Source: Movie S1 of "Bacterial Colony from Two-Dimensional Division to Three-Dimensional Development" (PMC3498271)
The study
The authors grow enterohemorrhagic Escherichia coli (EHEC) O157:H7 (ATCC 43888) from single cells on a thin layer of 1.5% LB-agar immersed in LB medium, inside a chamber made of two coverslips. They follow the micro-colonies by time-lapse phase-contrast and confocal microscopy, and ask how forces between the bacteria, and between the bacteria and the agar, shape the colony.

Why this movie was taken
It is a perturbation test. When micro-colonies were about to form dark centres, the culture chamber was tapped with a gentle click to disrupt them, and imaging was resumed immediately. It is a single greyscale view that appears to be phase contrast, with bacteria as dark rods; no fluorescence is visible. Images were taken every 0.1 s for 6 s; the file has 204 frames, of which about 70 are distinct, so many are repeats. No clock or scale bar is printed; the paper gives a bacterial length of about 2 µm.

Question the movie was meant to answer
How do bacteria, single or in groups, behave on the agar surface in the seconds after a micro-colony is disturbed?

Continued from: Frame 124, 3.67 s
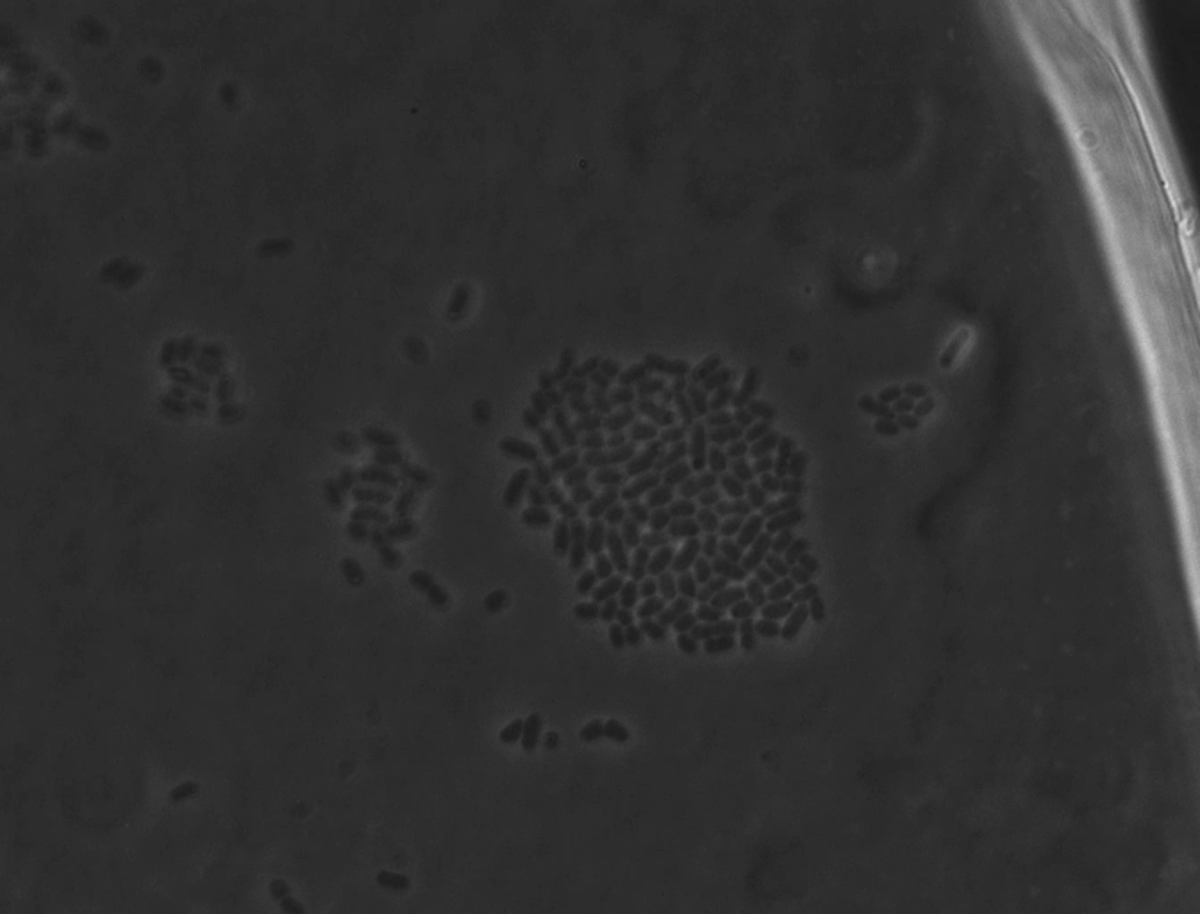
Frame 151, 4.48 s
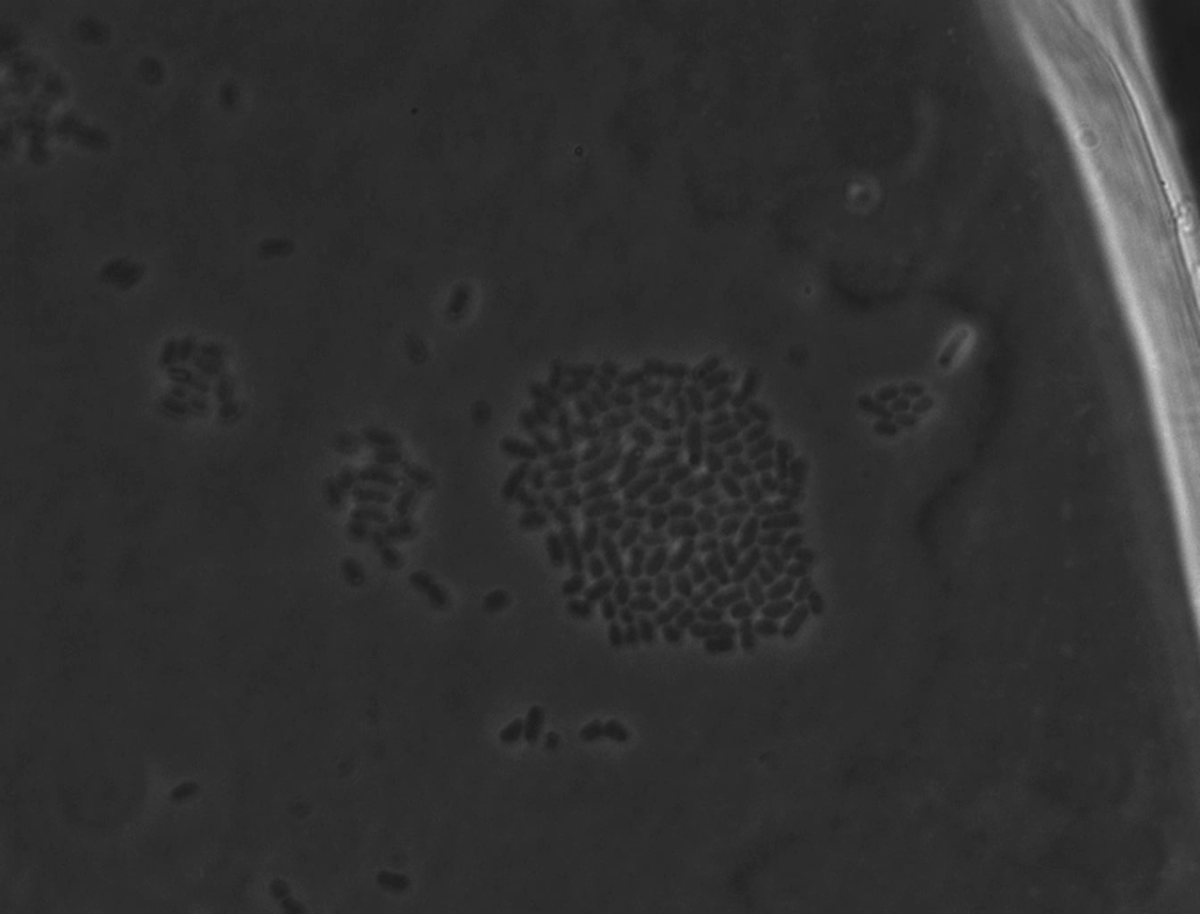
The large micro-colony is still creeping away from the bright boundary as one connected sheet, but the movement is now concentrated on its far side. Cells along the lower far flank slide outward by up to about half a cell width and repack, while the raised rod at the upper far shoulder folds down into the margin. The near-boundary flank hardly moves, so its cells have probably regained some hold or are no longer being pushed. Interior rods look softer and bright gaps between them more conspicuous, but anchored cells elsewhere soften too and the sheet does not gain area, so focus drift is likelier than stretching. The long dark interior rod shifts slightly with its neighbours, so its anchorage is not absolute.

The turned rod in the small group below slides a further fifth or so of its length toward the colony, early in the interval, so it is loosely held. The isolated rods and small cluster near the boundary stay put. The suspended object drifts steadily away from that cluster, which shows that the liquid above can still carry material past anchored cells.

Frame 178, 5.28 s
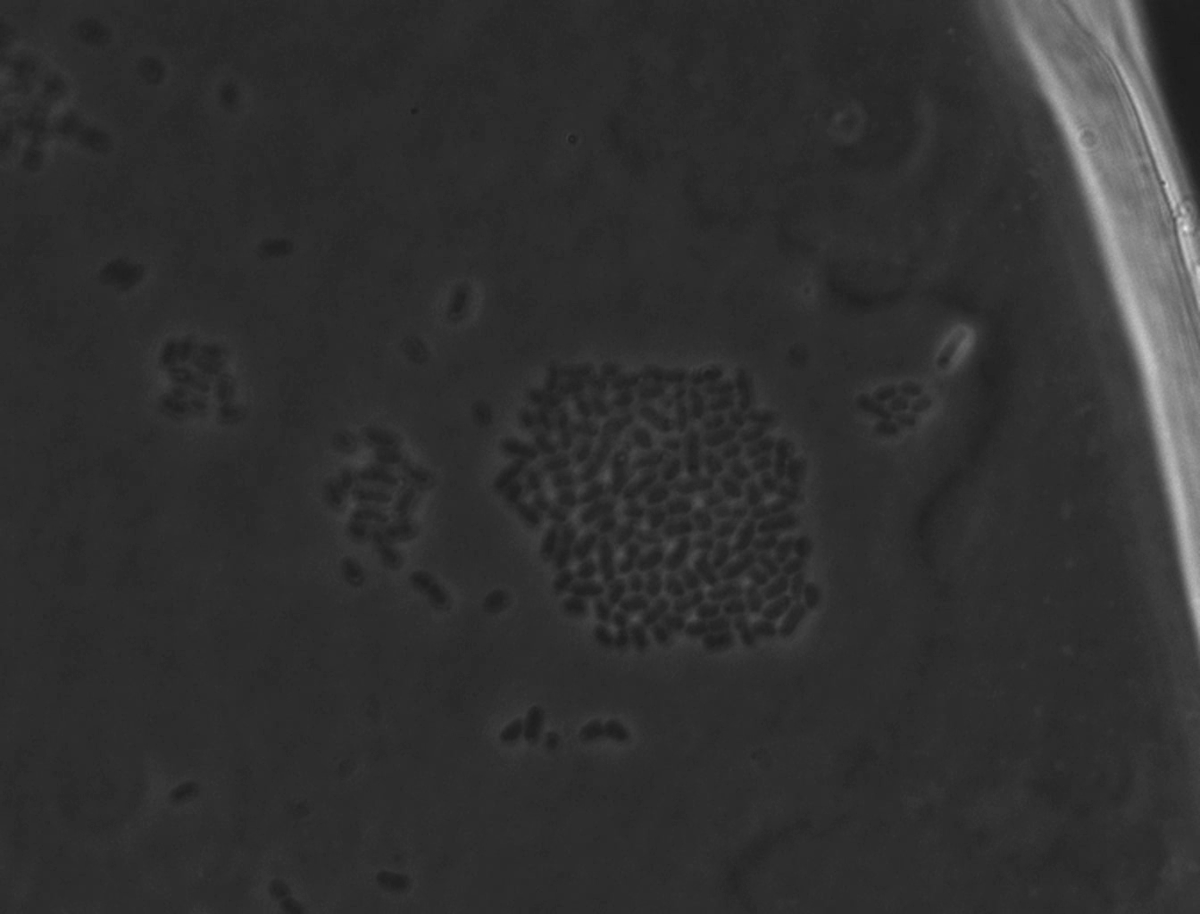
The large micro-colony is still yielding as a connected single layer, now mainly by repacking inside a fairly stable outline. The outward-pointing rods at the near-boundary side of its tip fold in by about 4.75 s, leaving a flatter cap. Cells along the lower far flank slide outward by roughly half a cell width to one width, while the opposite flank largely holds. Interior rods keep turning, and small bright gaps redistribute among them, as expected if cells slip past neighbours with patchy grip on the agar.

The suspended object drifts steadily along the boundary by more than two cell lengths, yet the tiny particle nearer the colony does not move at all, so the current is not shared at every height or place. The colony creeps sideways while its tip stays compressed against the object's direction, so simple drag by this drift explains it poorly; flagellar pushing, cohesion or a different flow near the agar remain possible.

The turned rod in the small group has stopped sliding and may have regained its hold. Most isolated cells and small clusters stay anchored.

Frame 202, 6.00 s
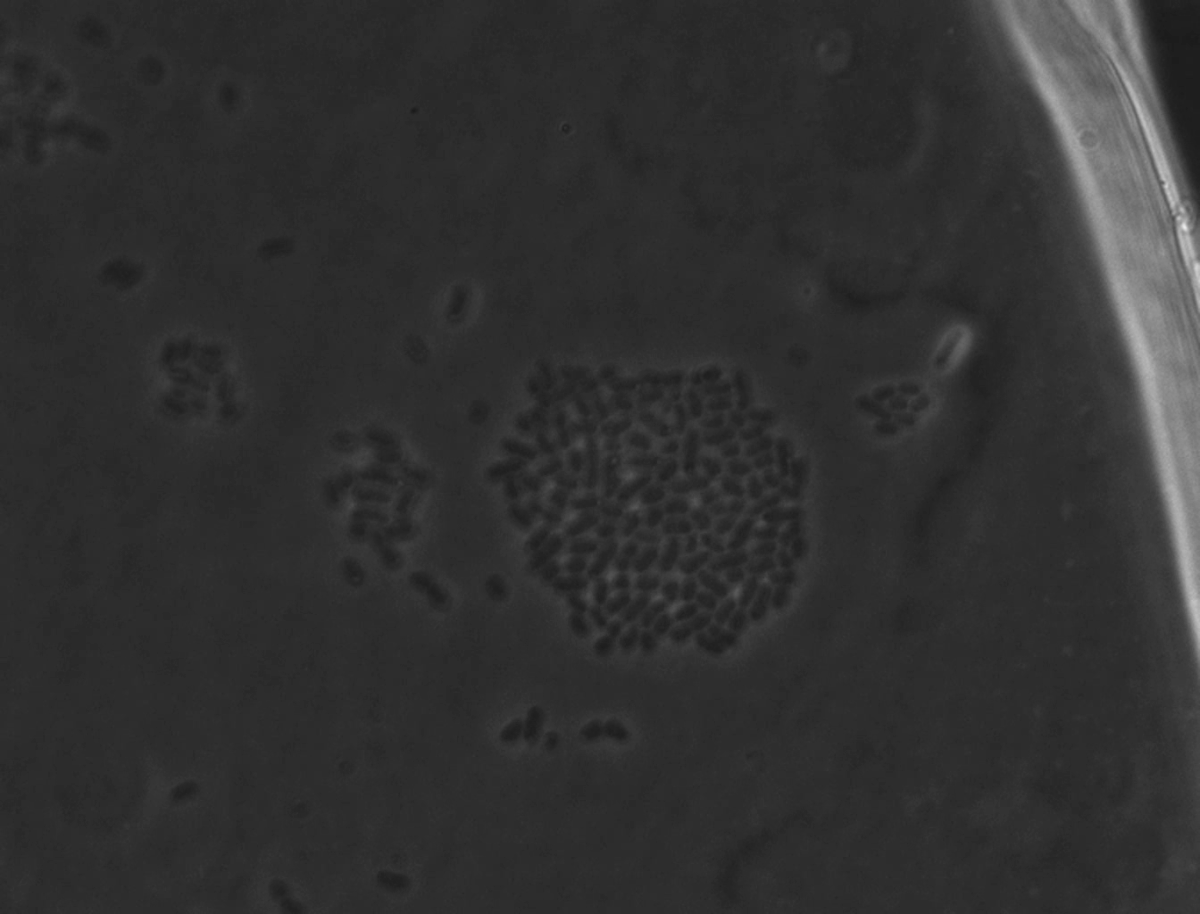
The large micro-colony becomes more compact as its corners are absorbed, much as a cohesive sheet rounds up when cells favour contact with neighbours. Cells on the lower far flank first slide outward by roughly a cell width and fill the recess there. The protruding rods at the lower near-boundary corner then fold inward abruptly between 5.76 and 5.88 s, so the flank I described as largely holding yields too. Lower interior rods repack into better aligned rows. Cohesion probably guides this shape change, but flow or flagellar pushing may still supply the motion.

An isolated rod between the colony and the mid-sized cluster turns and shifts by less than a cell length, so even some single cells are only loosely held. Most others and the small cluster stay anchored while suspended material keeps drifting above. By six seconds, the colony has neither dispersed nor settled: its cells remain a mobile, connected, essentially single layer with patchy grip on the agar.

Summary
EHEC rods growing on agar form a sheet, presumably clonal, held by two attachments: cell to cell and cell to agar. After the tap, the first outlasted the second. At 0.00 s the large micro-colony, one layer of well over a hundred rods, is drawn out into a teardrop with a thin tail. The tail folds onto the far flank within 0.12 s. The sheet creeps away from the bright boundary from the start, and by 2.24 s the tip is blunting and two rods just off the far flank (away from the boundary) have been taken into the margin. It yields fastest between about 2.3 and 2.8 s, and by 3.67 s has packed around an isolated rod. By 4.48 s the tip is flat, and by 6.00 s the colony is nearly round: its length-to-width ratio falls from about 1.8 to 1.15, its centre moves about two cell lengths, and its area stays nearly constant. Growth is negligible over six seconds, so this is rearrangement: cells slide and pivot past neighbours without dispersing, as in a cohesive fluid. Most single rods and the two mid-sized clusters stay put, apart from a few edge rods. The driving force, whether cohesion, flow or flagella, remains unresolved.

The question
Partly answered. Grouped cells in the large colony stay connected, take up nearby rods and round up (0.00, 2.24, 4.48 and 6.00 s). The small cluster near the boundary also folds into a more compact group near 1.1 s. Most single cells hold their place and none visibly swims away, although a few turn or jump, such as the rod below the colony between 3.13 and 3.28 s. Grip on the agar therefore varies between cells and groups. The movie does not separate cohesion from flow or flagellar pushing. Flow has some support: between 2.2 and 2.5 s a tiny particle shifts about a cell length and the inner edge of the bright boundary retreats fastest, just as the colony speeds up. However, the colony keeps rounding after both have nearly stopped. There is no pre-tap frame, so what the tap displaced, including any dark centre, is unknown. Later softening of interior cells is probably focus drift, because anchored cells blur too.

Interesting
1. The large colony goes from teardrop to near-disc in six seconds at nearly constant area, suggesting an effective surface tension from cell adhesion or from depletion by secreted polymers. The rounding is clear; its cause is moderately likely, and a moving liquid edge could have helped. Test: measure rounding rates in adhesin or polymer mutants, in non-flagellated and paralysed-flagella mutants, and with tracer beads to map flow.

2. The large colony flows while mid-sized clusters stay nearly fixed, so grip may weaken as growth stress builds in larger colonies. I am unsure: the small boundary cluster and the one at the field's edge also move, so local flow or agar wetness could explain it. Test: tap many colonies of known size and position, with imaging before and after.

3. Single holds seem to fail abruptly. The rod below the colony is still for three seconds, then turns and jumps half a cell length in one step and stops. In other work, E. coli adheres more strongly by its old pole, and local adhesive force in growing microcolonies drops when a pole is suddenly displaced (PMC5856753). Here both ends of the rod move, so a simple pivot on one pole does not fit; this is one cell, and a flow pulse or flagella could be the cause. Test: track pole age through divisions, then apply controlled shear while imaging attachment by TIRF.

